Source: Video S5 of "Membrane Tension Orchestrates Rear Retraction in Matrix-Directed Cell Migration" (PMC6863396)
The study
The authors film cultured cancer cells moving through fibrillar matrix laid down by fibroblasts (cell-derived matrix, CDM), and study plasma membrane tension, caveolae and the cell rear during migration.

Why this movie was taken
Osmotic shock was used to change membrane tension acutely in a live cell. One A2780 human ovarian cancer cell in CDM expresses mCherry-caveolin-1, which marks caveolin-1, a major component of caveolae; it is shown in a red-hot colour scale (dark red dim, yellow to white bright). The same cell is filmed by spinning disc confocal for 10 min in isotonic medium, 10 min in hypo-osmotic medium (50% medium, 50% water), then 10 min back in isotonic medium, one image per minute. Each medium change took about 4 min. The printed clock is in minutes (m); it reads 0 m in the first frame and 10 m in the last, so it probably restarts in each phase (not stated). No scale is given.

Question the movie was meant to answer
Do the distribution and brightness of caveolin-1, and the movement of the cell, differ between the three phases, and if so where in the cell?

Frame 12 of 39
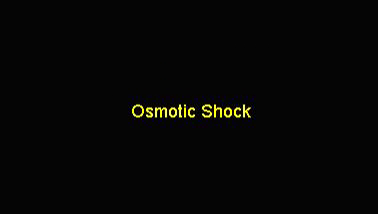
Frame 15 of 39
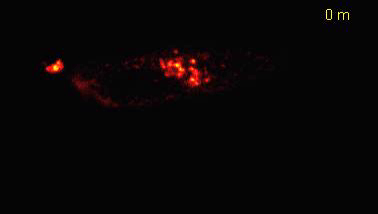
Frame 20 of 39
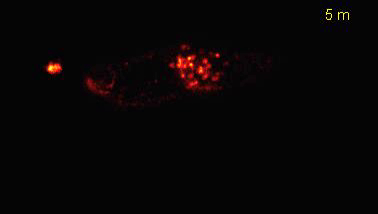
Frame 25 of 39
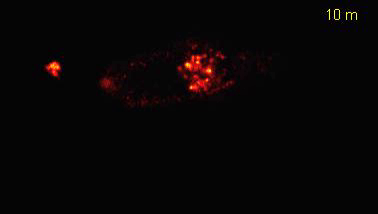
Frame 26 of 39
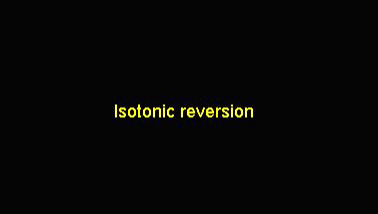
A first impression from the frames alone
The rear keeps retracting at about its baseline pace while its caveolin-1 band is nearly gone. Frames: in hypo-osmotic medium the rear band is a dim border, then a small patch, yet the tip advances about as far as in the isotonic baseline, while the inner pool slows and the front gains little. Inference: a dense caveolin-1 band is not needed from minute to minute for retraction. Either earlier signalling and contractility persist, or the tip is recoiling passively as the swollen cell shortens. This separates rear retraction from whole-cell translocation, which a single speed measurement would hide.

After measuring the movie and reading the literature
Cell tail keeps retracting after losing caveolin band
In the one cell shown, diluting the medium removed most of the caveolin-1 band at the tail, yet over the 10 minutes filmed the tail advanced at about its earlier pace while the inner caveolin pool slowed, so the cell shortened, although the tail seemed to pause as the medium was changed and moved nearly twice as fast once normal medium returned.

What cannot be tested comes first. This is one cell, with no second shocked movie, no sham medium change and no contractility or volume readout. The only other shocked cell shown in the paper as a before-and-during pair (Fig 3A) does slow at its rear. The observation is therefore 1 of 1 movie and 1 of 2 visible cells, and every mechanism is inference.

A moving A2780 cell carries a dense caveolin-1 band around its rear. The paper proposes that low rear tension lets caveolae form there, that they activate RhoA, and that this drives retraction. Diluting the medium should raise tension and stop the rear. The first reader noticed that here it does not stop.

The pixels agree. Rear signal on the display scale falls about 77% in shock and returns. The row-averaged rear edge moves 2.5-2.8 px/min before shock, 2.5-2.6 during it and 4.6-4.8 after it. Cross-correlation gives 21, 18 and 46 px. The inner pool slows from 4.05 to 1.78 px/min, and the rear-to-pool gap shrinks from 116 to 90 px. The front is too dim to judge.

Drift is not the cause: a remnant shed before the shock stays still within it. The remnant's brightness changes opposite to the rear's between phases, so part of the dimming may come from a different optical section. Still, isotonic frames 11 and 29 bracket the shock, and the rear moved 44.5-56 px between them.

Several measurements count against a simple reading. Over the change into shock the rear moved only 3-6 px, so it may have paused before resuming. Against its own recovery the shocked rear runs at about 55% speed. Its corner was tethered until about frame 10, so release of that anchor could hide suppression. About a quarter of the rear signal remains. I weakly favour earlier contractility and shape tension being spent, but the rear did not slow with time, and H1152 acts fast in Fig 4K.

The source says rear movement was suppressed and cites this video. Its pooled data support that: Fig S3C falls from about 5 to 1.6 µm, with outliers still moving. RhoA also falls (Figs 4E, S4L). Fig 6E shows recoil speed lagging caveolae loss, although the text says only 'halted'. The nearest other paper opened, PMC11509677, shows caveolae disassembly under shock, without rear speed in the passages read.

Verdict: real in this one cell, at odds with the sentence it illustrates, within the published spread, and no challenge to the population result.

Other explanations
1. Anchor release hides suppression (25%). The tail corner stayed at x about 38-48 through baseline and detached at about frame 10, so a slowed baseline could equal a suppressed but freed rear. For: shock speed is only about 55% of recovery speed. Against: the baseline rear away from the pinned corner (rows 86-106) also moved at 2.4-3.9 px/min, and the rear did not speed up just after detachment.
2. Swelling followed by volume or tension adjustment (20%). For: the rear hardly advances over the medium change and then runs at baseline pace, and the cell shortens. Against: visible body height does not fall in the shock and rear caveolin does not return while hypo-osmotic. Volume is not measured.
3. Residual caveolin is enough (10%). For: a patch persists at the advancing tip. Against: Fig 3B mean loss is about 40%, less than here on a different scale, and the pooled shocked cells still slow (Fig S3C).
4. Section or focus change, or drift (5%). It probably adds to dimming and tip shape between phases, but the isotonic-to-isotonic advance is not explained by it.

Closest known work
Nearest: PMC6863396 (source, opened). Same experiment; reports average suppression of rear movement and a model with a lag. Left as new: paired rear and pool speeds in 1 cell, showing that Video S5 does not show the rear slowing it is cited for.
- PMC11509677 (opened by keyword): hypo-osmotic shock rapidly and reversibly disassembles caveolae in RPE1 cells, whose rear retraction promotes caveolae accumulation. In the passages read, no rear speed under shock.
- PMC7984637 (opened by keyword): models of the same rear system. Keywords for osmotic shock, lag or delay returned no such passage; the full text was not read.
- PMC5552771 (abstract only): hypo-osmotic flattening lowers caveolin-1 density; no migration.
- PMC8076160, PMC3418245, PMC9576788 (abstracts only): caveolin and actin feedback, cavin-1 and migration, rear SWELL1 in confined migration; none mentions this dissociation.

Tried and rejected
- Hull and closing segmentation at several thresholds: rejected, because the remnant merges with the cell and the pool swaps as largest object.
- A relative edge at 35 units over the dim cap: unstable in shock frames, replaced by row-averaged edges and cross-correlation.
- Front tracking: too faint and threshold-dependent.
- Drift or duplicated frames: rejected by the static remnant and frame differences.
- Micrometre conversion: no scale, so pixels only.
- Positive control: the same rear measure finds the obvious recovery speed-up (4.6-4.8 px/min).
- Needed but not possible: other shocked cells, an untreated cell with a sham medium change, volume, myosin or RhoA in the same cell.

